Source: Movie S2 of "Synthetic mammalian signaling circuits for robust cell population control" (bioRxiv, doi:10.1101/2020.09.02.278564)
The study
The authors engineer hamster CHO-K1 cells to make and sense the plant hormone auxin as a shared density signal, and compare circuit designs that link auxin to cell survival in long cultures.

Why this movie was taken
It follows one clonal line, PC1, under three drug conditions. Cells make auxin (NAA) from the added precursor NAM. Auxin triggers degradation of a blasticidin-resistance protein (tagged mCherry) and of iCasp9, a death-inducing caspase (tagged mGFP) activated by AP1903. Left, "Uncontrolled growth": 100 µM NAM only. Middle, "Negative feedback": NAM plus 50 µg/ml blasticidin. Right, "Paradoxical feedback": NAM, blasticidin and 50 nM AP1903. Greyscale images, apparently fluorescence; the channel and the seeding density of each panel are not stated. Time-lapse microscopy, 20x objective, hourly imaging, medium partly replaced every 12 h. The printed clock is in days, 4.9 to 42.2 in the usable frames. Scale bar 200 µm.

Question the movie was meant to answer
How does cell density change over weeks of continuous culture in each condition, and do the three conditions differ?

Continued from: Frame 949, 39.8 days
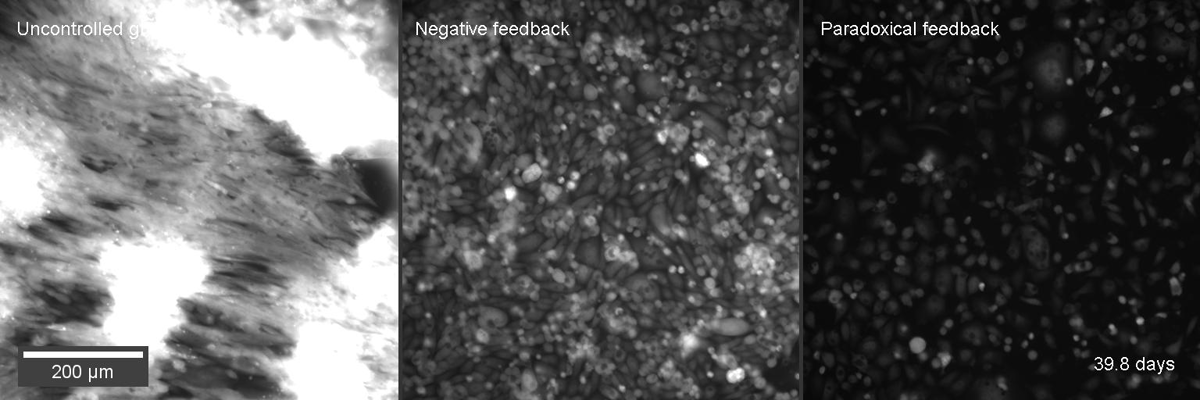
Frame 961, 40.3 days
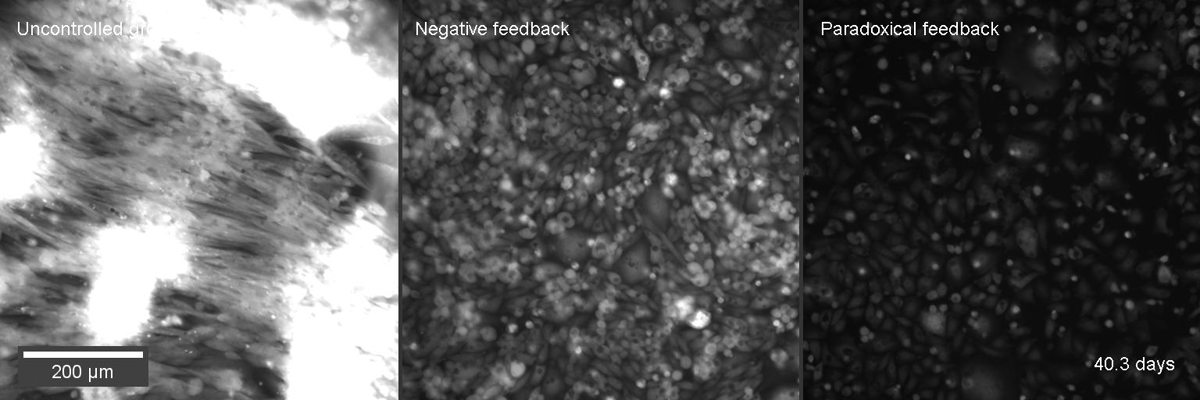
With AP1903, the population continues its recovery from the third decline, mainly by covering more ground. With the field still, cells in view rise only from about 355 to 385 between 39.8 and 40.3 days, while dim, spread cells close gaps and draw into a more continuous layer across the lower part; the ground on one side stays bare. Half a day is less than one CHO doubling, but a gain near a tenth is slow even so, so spreading and migration account for much of the cover, and some cells are probably dying or arrested. Auxin has probably fallen enough for resistance to hold, without iCasp9 clearing the sparse cells. A giant cell still lies broadly flattened, so my suggestion that one was retracting under blasticidin stress is not supported.

The blasticidin-only sheet stays confluent about fifteen days on. Rounded cells become more widespread over the flat layer, yet no holes open, so continued division or piling fits better than a death wave, and escape remains likely.

With NAM alone, spindle-shaped cells extend into the small bare space beside the ridge and partly cover it, so the widening suspected at 39.8 days did not continue and repair now outpaces any contractile pulling.

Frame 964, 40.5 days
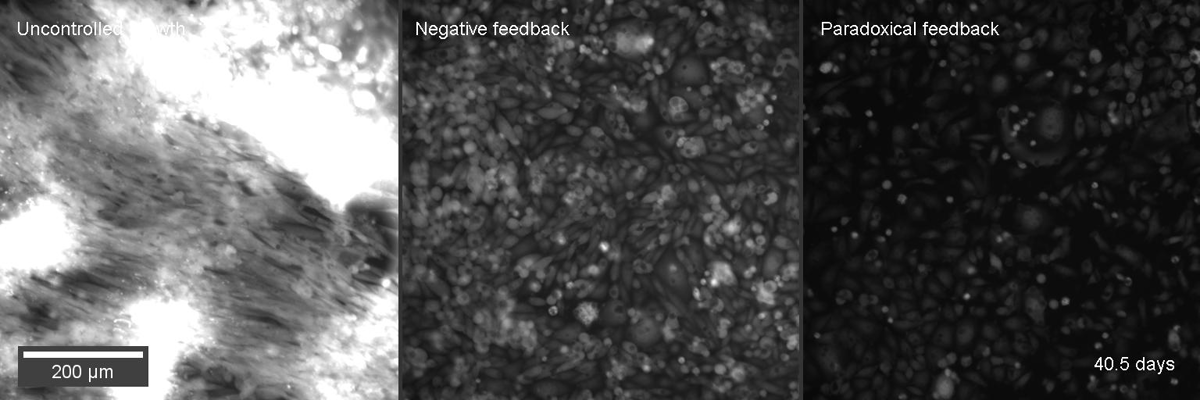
The blasticidin-only population sheds part of its upper layer while its base holds. Between 40.4 and 40.5 days, many bright rounded cells disappear from one side, exposing a continuous layer of flat, spindle-shaped cells; elsewhere heaps remain. The loss coincides with a shift of all three fields, so handling or a medium change may have rinsed off loosely attached cells, some perhaps dying. Shedding makes continued piling less sufficient an explanation for the rounded cells than I suggested at 40.3 days. The intact base still favours escape from auxin-triggered killing.

With AP1903, the cells hold roughly the same density over these few hours. The fuller patch at one edge was brought in by the shift, so it is not evidence of growth. The giant cell remains spread, with small rounded cells beside or over it, and no renewed death wave follows.

With NAM alone, the mounds and aligned spindle cells persist without clear contraction or growth.

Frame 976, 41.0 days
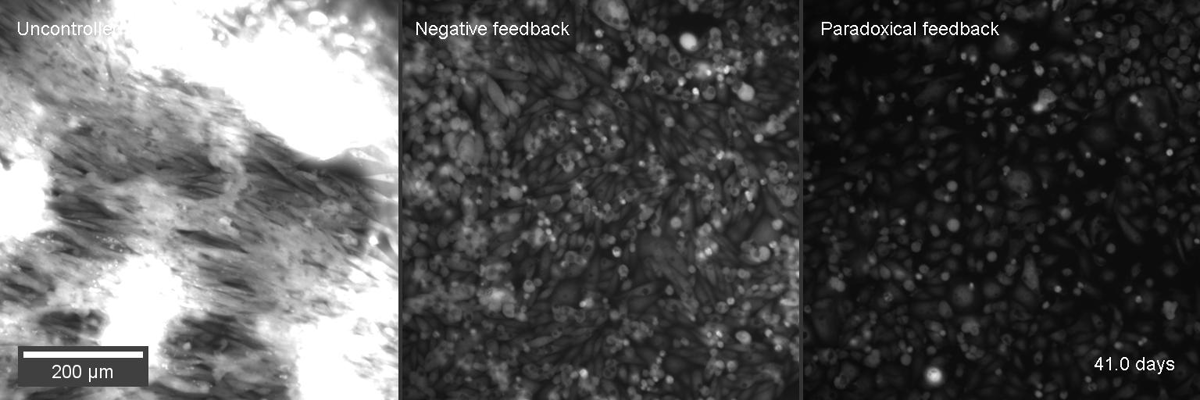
With AP1903, a giant, flattened cell collapses while the population around it keeps slowly filling its bare ground, from about 385 cells in view at 40.5 days to about 410 at 41.0. The cell is still broadly spread at 40.7 days; by 40.8 it has contracted to a bright core inside an emptied ring with remnants at its former edge, and by 41.0 only a compact bright body remains. This fast retraction suggests death, from iCasp9, blasticidin or failure of a polyploid cell; the movie cannot tell which. More small rounded cells lie nearby at 41.0 days, but no general death wave is evident.

The blasticidin-only sheet continues to turn over its upper layer. More small, bright rounded cells, some probably dying, sit over spindle-shaped cells, and one small gap opens, yet the base remains largely confluent, so escape still looks likely.

With NAM alone, aligned cells between the mounds separate along dark slits that widen by 41.0 days, probably as contractile mounds pull and thin the bands between them.

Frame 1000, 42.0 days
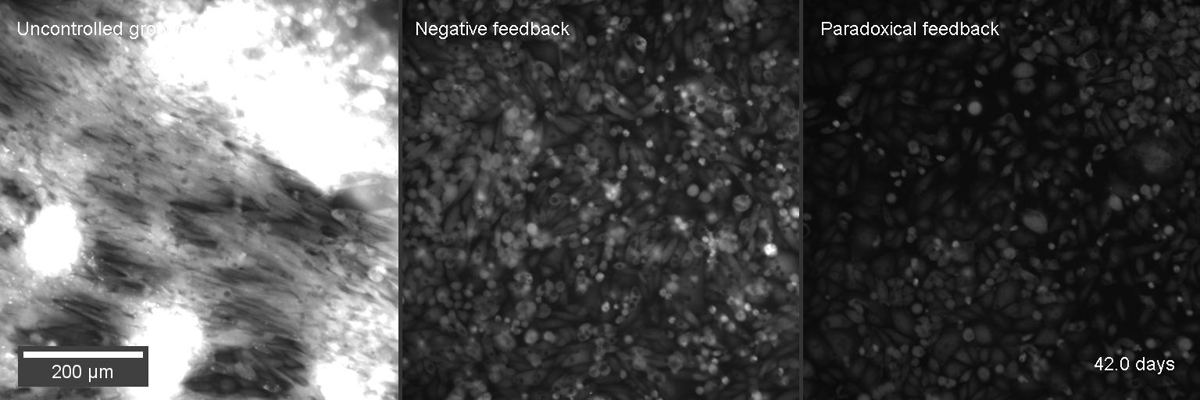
With AP1903, the population goes on recovering and no new death wave starts. By 42.0 days about 445 cells are in view, as many as just before the third decline, although uneven gaps remain. Flat cells form a nearly continuous layer over the lower field and stay looser above it. Small bright rounded cells rise again by 41.4 days and become fewer from about 41.5, so those clustered at 41.0 did not herald a crash. The drop coincides with another shift of all three fields, so dead cells may have been rinsed away. The remains of the collapsed giant cell, still attached at 41.4, vanish then from ground that stays in view, supporting its death; two other very large cells stay intact, so this looks like an isolated event. Division outpaces loss for now, but one day cannot show whether this density will hold or fall again.

The blasticidin-only sheet remains confluent nearly seventeen days on, while rounded cells thin and then accumulate again above it, fitting turnover in escaped cells.

With NAM alone, one mound rounds into a smaller, smoother mass and its neighbour narrows, supporting contraction. The aligned cells between them stay connected, so the slits have not become tears.

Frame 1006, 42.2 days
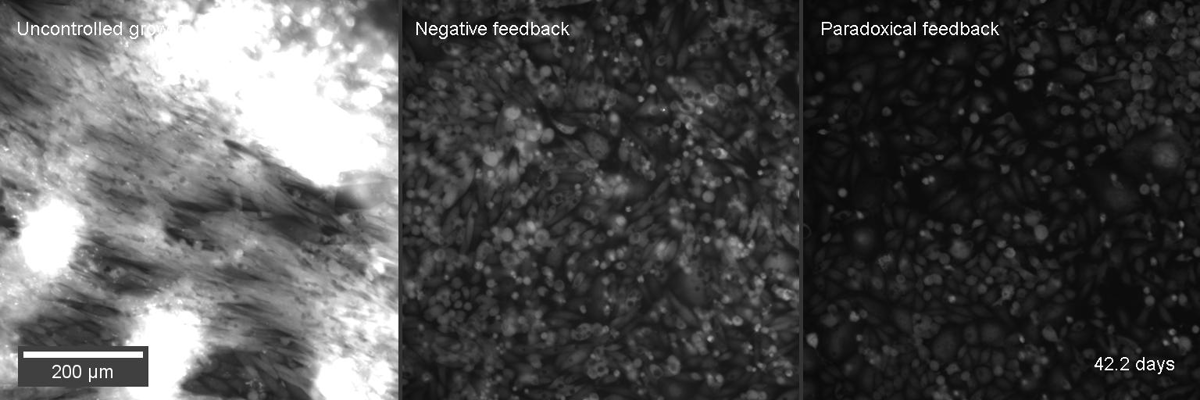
With AP1903, the population ends at about the density it had before its third decline, roughly 440–455 cells in view with some gaps, and starts no new death wave in these few hours. A bright rounded cell seems to cross a large oval cell at 42.1 days and lies beside it by 42.2, while the large cell stays attached and its neighbours stay spread. The blasticidin-only sheet reached about 600 cells; this population has turned back from about 400–450 three times, so no runaway takeover is visible. That fits iCasp9 removing auxin-deaf cells, but the movie stops at what could be a fourth peak, so a steady state, partial resistance or a longer oscillation all remain possible.

The blasticidin-only sheet remains essentially confluent, with rounded cells above spindle-shaped ones and only a narrow slit opening. Two crashes followed by seventeen days of cover make escape from auxin-triggered death the likeliest reading, but the movie does not identify the change involved.

With NAM alone, mounds and aligned bands persist without tearing, so crowding itself never curbs this population as the circuit does. All this rests on one field per condition.

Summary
PC1 cells turn NAM into auxin, which reports crowding and degrades both blasticidin resistance and iCasp9. With NAM alone, losing these proteins costs nothing. The cells merged by about 7.2 days, then built a multilayer that tore, healed and gathered into mounds but never collapsed. With blasticidin, crowding probably stripped resistance. The sheet crashed at 8.2–9.4 days, regrew, and crashed again at 19.7–21.3 days. After a third rebound that covered the ground by about 25 days and packed tightly by 27, it stayed covered to the end, probably because cells had escaped auxin-triggered death. With AP1903 added, cells that keep iCasp9 should die, so escape should cost survival. This population crashed at 8.9–10.6 days, was reseeded by a clump at 17.7, lost more than half its cells by 29.1, and declined again at 34.8–37.3. By 42 days it had regrown to the density it had before that last decline. iCasp9 activity, auxin and resistance levels were never directly visible, so these molecular steps are inferred from the circuit design and the timing of death.

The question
The movie answers this partly. The conditions clearly differ. NAM alone stays dense (22.8, 40.3 and 42.2 days). Blasticidin alone gives two boom-and-bust cycles, with a trough at 22.8, then lasting confluence from about 25 days (33.0–42.2), with some 600 cells in view when first fully packed. With AP1903, density swings between troughs (near zero, then roughly 150–180, then about 245 cells) and peaks of only about 400–450, reached near 9, 27.6 and 34.5 days and again at 42. Paradoxical feedback therefore delays or prevents takeover over this period, without holding density steady. A wider field in Movie S3 shows the same contrast, and there the paradoxical culture falls again near 42 days. The movie does not show that iCasp9 removed escapees, and it ends before showing whether a fourth decline follows. One field per condition, frequent field shifts and uncertain seeding also limit conclusions about whole wells.

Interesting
First, giant flattened cells appear in both drug-treated populations, and some retract within about two hours: one under negative feedback at 22.4 days, and two under paradoxical feedback at 22.7 and 40.8. Drug-triggered auxin death is not needed to make them, because Movie S1 shows them with enlarged nuclei where no auxin precursor was given. They may be polyploid cells, and I am unsure why they form or die. DNA staining, lineage tracking and drug-free controls would test this.

Second, unpenalised cells align in bands between mounds that compact while gaps open and heal. This suggests tissue-scale contraction, although growth and shedding contribute. I am fairly confident of the compaction and less sure of the force. Myosin inhibition, laser cuts and traction measurements would test it.

Third, successive troughs under paradoxical feedback became shallower while the peaks stayed alike. The feedback could be damping, colonies could be falling out of phase, or partly resistant cells could be enriched; in other iCasp9 cells, repeated dosing selects low iCasp9 (PMC8748834). Three declines in one field cannot separate these, and the late fall in Movie S3 argues against simple damping. Replicate wells, auxin measurements and re-challenging late cells beside founders, with iCasp9 and resistance levels assayed, would help.

